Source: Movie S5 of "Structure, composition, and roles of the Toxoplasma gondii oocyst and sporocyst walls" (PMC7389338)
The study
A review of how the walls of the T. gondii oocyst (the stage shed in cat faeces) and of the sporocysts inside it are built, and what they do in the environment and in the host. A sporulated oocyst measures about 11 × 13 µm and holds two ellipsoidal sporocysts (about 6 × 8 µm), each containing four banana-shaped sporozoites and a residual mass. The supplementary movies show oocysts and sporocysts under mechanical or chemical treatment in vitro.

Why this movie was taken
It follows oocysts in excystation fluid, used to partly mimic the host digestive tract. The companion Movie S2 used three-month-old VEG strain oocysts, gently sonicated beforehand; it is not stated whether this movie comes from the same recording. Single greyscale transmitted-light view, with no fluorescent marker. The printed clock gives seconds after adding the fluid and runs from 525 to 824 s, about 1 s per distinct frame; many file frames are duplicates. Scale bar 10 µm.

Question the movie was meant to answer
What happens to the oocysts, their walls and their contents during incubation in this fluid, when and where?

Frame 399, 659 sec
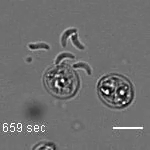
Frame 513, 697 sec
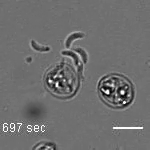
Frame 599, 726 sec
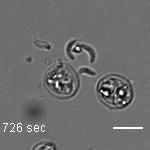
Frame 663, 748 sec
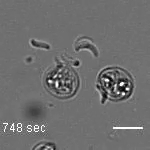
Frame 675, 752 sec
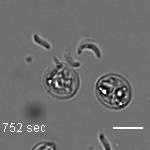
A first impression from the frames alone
A projection lengthens at the exit over more than two minutes, far slower than the earlier exits. Seen: a grainy spike stands at the exit by about 659-704 s. It is short and dark at 726-729 s, leans and swings on a fixed base at 764-802 s, then becomes a straight, dark rod about 5 µm long that keeps its direction from about 809 to 824 s. Earlier sporozoites put a similar length outside in 1-3 s. Inference: this may be a sixth sporozoite caught partway, weakly motile or held at the rear. It could also be a hinged wall flap or extruded sporocyst plate turning into the plane of view. If it is a parasite, one breach gives both rapid and near-stalled exits, so the limit would lie partly in the cell and not only in the wall.

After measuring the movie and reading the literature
Stiff rod at oocyst gap, possibly wall debris
After five parasites have left one Toxoplasma oocyst through a gap, a thin, straight rod appears there, and it looks somewhat more like a curled piece of inner cyst wall than a sixth parasite caught on the way out, though this movie cannot decide.

The tests that would identify this object, a wall or parasite label, its 3D length, and footage after 824 s, cannot be run on this movie. What follows concerns one projection on one oocyst.

In Movie S5 sporozoites leave a T. gondii oocyst through a gap in its wall. After the fifth, something remains at the exit. The first reader saw it lengthen over two minutes and suggested a sixth sporozoite, far slower than its siblings.

The projection is real. It is clear from about 672-680 s, once a covering sporozoite moves aside, and lasts to the end, without drift or refocusing that could create it. Slow lengthening is only partly right. Projected length rises from 2.4-3.0 µm (695-710 s) to as much as 4.7 µm (about 773 s), falls back to 3.2-3.5 µm (800-808 s), then steps to about 5 µm between two distinct frames and stays. Darkness rises with it, as expected of something turning into the focal plane; tilt and growth are not separated. All three earlier emergences watched protruded in 1-2 s, but one kept its rear in the gap for about 20 s, so the contrast is softer than stated.

At three of three burst free sporocysts in the companion movies, the wall leaves straight rods beside curved sporozoites; in S3 one changes from a faint double line to a dark rod in about 4 s. Fig. S1 labels a similar piece as autofluorescent wall remnant. From 809 s the S5 rod is straight, narrow and nearly fixed for 15 frames. None of 350 overlapping 15-frame windows from the control sporozoites was both as straight and as narrow.

Other measurements weaken this. Over matched short lengths, more than half of free-sporozoite frames are also nearly straight, and two windows hold their angle as steadily. Only one of two S3 rods measured shares the narrow width, widths are near the resolution limit, S2 rods could not be isolated, and before 809 s the rod's curvature does not differ from a sporozoite's. The one-second step would suit a motile cell. I put a curled sporocyst plate at 50%, a stalled sporozoite at 40% and an oocyst-wall flap at 10%.

The source describes plates splitting and curling, and cites S5 for release through the oocyst wall, but the passages and figures viewed (Figs 6, 7, S1, supplementary text) do not mention this rod. PMC5027544 describes plate separation and empty sporocysts inside oocysts. Five searches found no extruded plate or stalled exit. The proposal that the cell limits its own exit rests on one unidentified object and is untested; the fluorescence contrast in Fig. S1 would settle the identity.

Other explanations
Sixth sporozoite caught partway (about 40%). For: it sits at the exit used by sporozoites; five of a possible eight have left; the 1.7 µm step in about 1 s is as fast as earlier emergences; darkness resembles free cells; 1 of 3 watched cells lingered with its rear held for about 20 s; length-matched straightness does not exclude it. Against: in 0 of 20 frames was the emerging control cell at 610-630 s straight by the whole-skeleton measure, and 0 of 350 windows were as straight and narrow together. An edge-on banana could still look straight.
Hinged oocyst-wall flap (about 10%). For: fixed base and swinging at 745-800 s. Against: the oocyst outline beside it looks unchanged (by eye only); a step from 3.2-3.5 to 5 µm needs a large tilt.
Tilt rather than growth applies to all identities and is not excluded: length and darkness rise together and 3D length is unmeasured.
Focus or drift artefact: very unlikely.

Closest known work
Nearest: PMC7389338 (source, opened): plates split and curl; wall remnants persist in most oocysts and outside. Left as new: only the position, one possible piece of wall protruding through one oocyst gap after five exits, unproven.
PMC5027544 (opened): plates separate at the sutures and empty sporocysts remain in excysted oocysts, in macrophages, by electron microscopy; no live exit.
PMC7248298 (opened): opening of the oocyst wall is suggested to be one of the most limiting steps; no single-exit timing in passages read.
PMC10721906 (only the abstract opening in search results): Plasmodium excystation by local capsule breakdown; a different oocyst.
Five searches returned no report of a stalled T. gondii sporozoite or an extruded plate at an oocyst gap. Classic papers (Christie 1978, Ferguson 1979d) were not read.

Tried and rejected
Component masks at 805-808 s returned nothing because the short rod falls below the mask, so those times rely on ray profiles. Ray tracking before about 675 s followed a covering sporozoite and was discarded; 775-795 s was unreliable. Template matching to place the S5 field in S2 gave at best r=0.33, so history before 525 s is unknown. The first version of the control test returned no output and was rerun as checks. Whole-skeleton curvature alone was an unfair test (the rod is shorter than a whole cell); the length-matched version weakened it. S2 rod widths could not be isolated.

